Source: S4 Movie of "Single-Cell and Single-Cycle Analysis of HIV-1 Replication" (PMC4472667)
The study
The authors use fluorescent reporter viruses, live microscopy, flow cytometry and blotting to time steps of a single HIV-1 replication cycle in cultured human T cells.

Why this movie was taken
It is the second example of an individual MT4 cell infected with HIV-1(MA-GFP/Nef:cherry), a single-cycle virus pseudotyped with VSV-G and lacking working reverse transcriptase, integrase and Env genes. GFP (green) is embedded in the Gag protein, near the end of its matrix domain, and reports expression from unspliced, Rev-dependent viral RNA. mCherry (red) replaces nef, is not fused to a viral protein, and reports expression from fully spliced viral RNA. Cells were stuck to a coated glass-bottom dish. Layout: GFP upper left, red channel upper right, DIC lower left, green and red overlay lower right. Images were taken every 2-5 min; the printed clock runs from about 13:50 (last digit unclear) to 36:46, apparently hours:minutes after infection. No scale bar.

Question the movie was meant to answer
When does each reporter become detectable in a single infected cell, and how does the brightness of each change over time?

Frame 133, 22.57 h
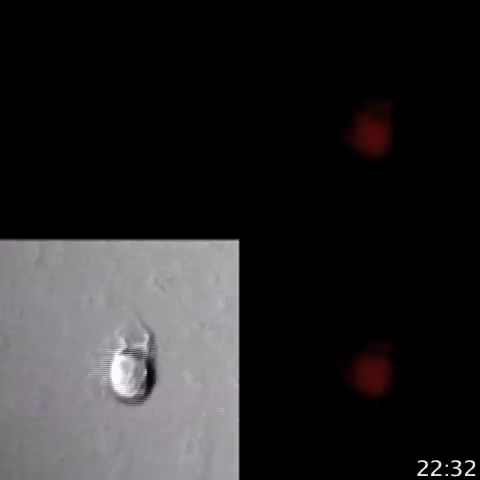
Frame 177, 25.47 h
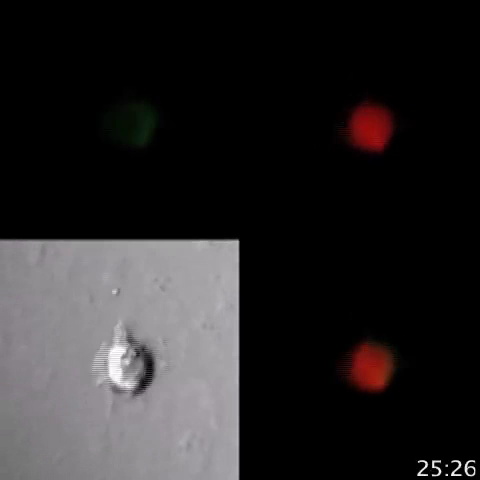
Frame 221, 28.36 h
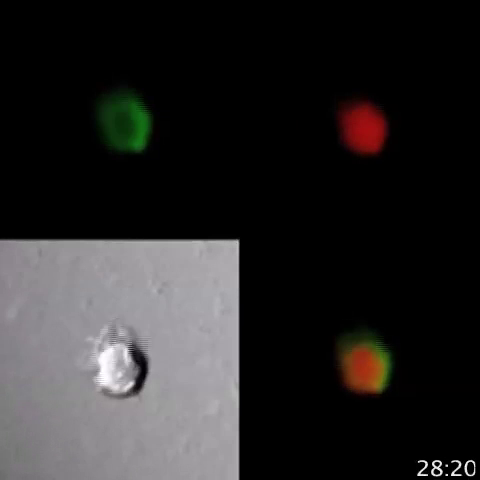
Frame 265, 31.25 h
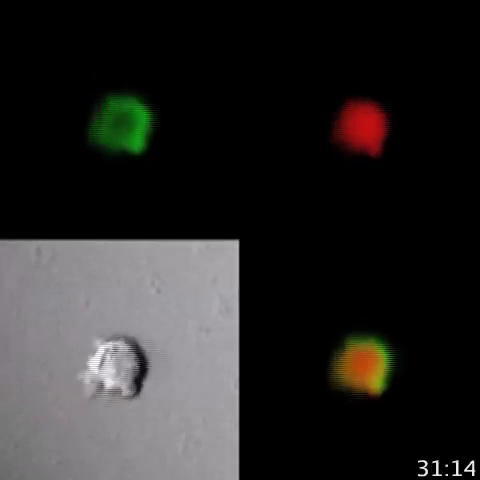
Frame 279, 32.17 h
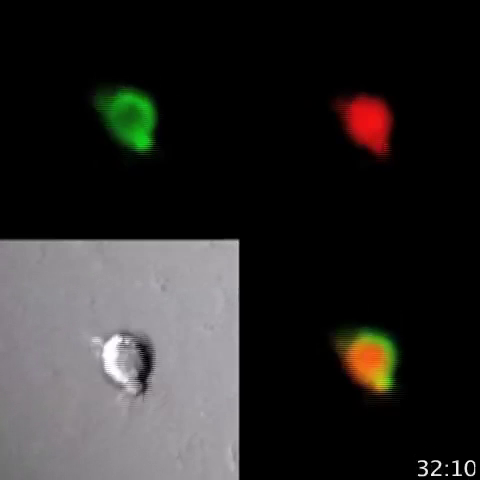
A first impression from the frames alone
MCherry pauses as MA-GFP takes off, then starts rising again. Seen: total mCherry climbs to about 24:20, stays flat until about 27:00 while MA-GFP goes from a trace to clear, then rises again along with MA-GFP. Established: Rev exports unspliced RNA before it is fully spliced, so Rev build-up can explain less mCherry and more Gag. Inference: diversion by Rev alone does not easily explain the later recovery. Viral RNA output may rise enough to feed both RNA classes, or Rev's effect on splicing may reach a limit, giving an early, switch and joint-output sequence in one cell. Bleaching, slower transcription, and changes in shape or focus remain open.

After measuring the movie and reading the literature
HIV's early reporter pauses, then rises again
In one infected T cell the marker of early HIV genes rises fast, stalls for about two and a half hours around the time the virus's structural protein appears, then rises again; a stall followed by a clear renewed rise was seen in 3 of the 6 movies measured, and its cause was not tested.

The decisive tests, blocking Rev or its export and counting spliced and unspliced RNA, cannot be run on these movies, so the cause is untested. The timing test that could be run came out mixed.

HIV-1 first makes fully spliced RNA, including that for Rev; Rev then exports unspliced RNA for Gag (established). In this MT4 cell, mCherry from spliced RNA climbs at 72 thousand display units per hour, is flat at 2.2±3.3 from 24.4 to 27.0 h, then climbs at 36.5±3.2 until 29.5 h before slowing again to 15.4±5.6. MA-GFP climbs through the pause. Two breaks, at 24.2 and 26.7 h, fit better than one break or a single logistic (this comparison was made in the main cell only). Red is not saturated and its outline does not change size during the pause.

Across six movies, counting this one, the early reporter slows sharply in six and then clearly rises again in three: this movie, S2 and S5. S1 recovers weakly, S6 mainly slows, and S3 has overlapping cells and a display ceiling. S5 recovers although its Gag is not fluorescent, so Gag-GFP bleed-through is not needed there. In the main cell a small contribution remains possible: the late coefficient is 0.10-0.13, enough for at most a third of the rise.

The link to late onset is weaker than the first reader stated. The break is close to the first MA-GFP here, but slowing starts earlier; in S2 the early signal flattens over an hour before the late one crosses threshold, and in S3 it keeps rising for 2.5 h afterwards. Because Gag detection lags Rev, this neither proves nor excludes Rev.

The source paper, the nearest known work, already reports that the early reporter 'plateaued, or increased less rapidly' and suggests Rev diversion. Of four longer traces it plots, one clearly rises again, two drift up and one does not. The renewed rise is not discussed in the text I read, and the supplementary windows are mostly too short. A Tat-Rev model predicts oscillation, but with cycles over 150 h in macrophages.

Rev diversion remains the likeliest account of the pause (inference, about 55%). General growth in viral or cell output is the simplest account of the recovery (about 40%); in S5 the cell image enlarges with little change in mean brightness. What is left as new is modest: an explicit description and a count of a recovery that the paper plots. Full-length raw traces from the 59 published cells would show how common it is.

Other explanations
MA-GFP bleed-through makes the second rise: about 5-10% as sole cause. Red is about equal in the top and bottom quarters of green pixels (158 v 152 at frames 230-239; 161 v 176 at 250-259). Against that, green-to-red coefficient with depth controlled stays positive (0.54±0.15 early, 0.30, 0.22, then 0.10-0.13 late); the late value would allow at most about 13 of a roughly 42-unit rise, and its fall suggests shape. S5 rises again without fluorescent Gag. 
Bleaching balance makes the pause: about 10%; with constant production it predicts no renewed rise, but bleaching was not measured. 
Focus, shape or lamp: about 5% for the pause (green climbs through it); about 20% as a material part of later shared waves, given residual correlation 0.57. 
Transient fall in transcription: about 20%; Gag RNA already made could keep green rising. 
Host-cell growth or provirus duplication makes the renewed rise: about 25%; no cell-cycle marker. 
Rev effect reaching a limit, or feedback undershoot and recovery: about 15%; no RNA data. 
Display saturation: excluded in the main pause; affects S3 and later S1, S2, S6.

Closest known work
PMC4472667 (source, opened): nearest. Reports the same plateau and the Rev proposal, and plots one clear recovery without discussing it. What is left as new is only the explicit description of the recovery and its count, 3 of 6 movies. 
PMC4303933 (opened at keyword passages): Tat-Rev model in which feedback gives oscillating early output; theory for macrophages, cycle over 150 h, not a 2.5 h pause. 
PMC11878058 (opened at keyword passages): dual unspliced and multiply spliced reporter; Rev lowered the spliced reporter in some clones; no single-cell time course in the passages read. 
PMC9145009 (opened at keyword passages) and PMC4009772 (opened at keyword passages): no such pause in the passages read. 
PMC4009778: abstract only. Work outside open PMC was not searchable.

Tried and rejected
Clipping, spliced frames, single logistic, sigmoid plus line and one-break fits (main cell only). Spatial bleed-through test (mostly negative, coefficient not zero). S5 and S6 as controls without fluorescent Gag: S5 repeats the recovery, S6 mainly slows. Claim of tight alignment to late onset dropped: 1 of 3 usable movies. S3 set aside for overlapping cells and display ceiling, but its contrary timing is reported. Seven literature searches found no report of the recovery.

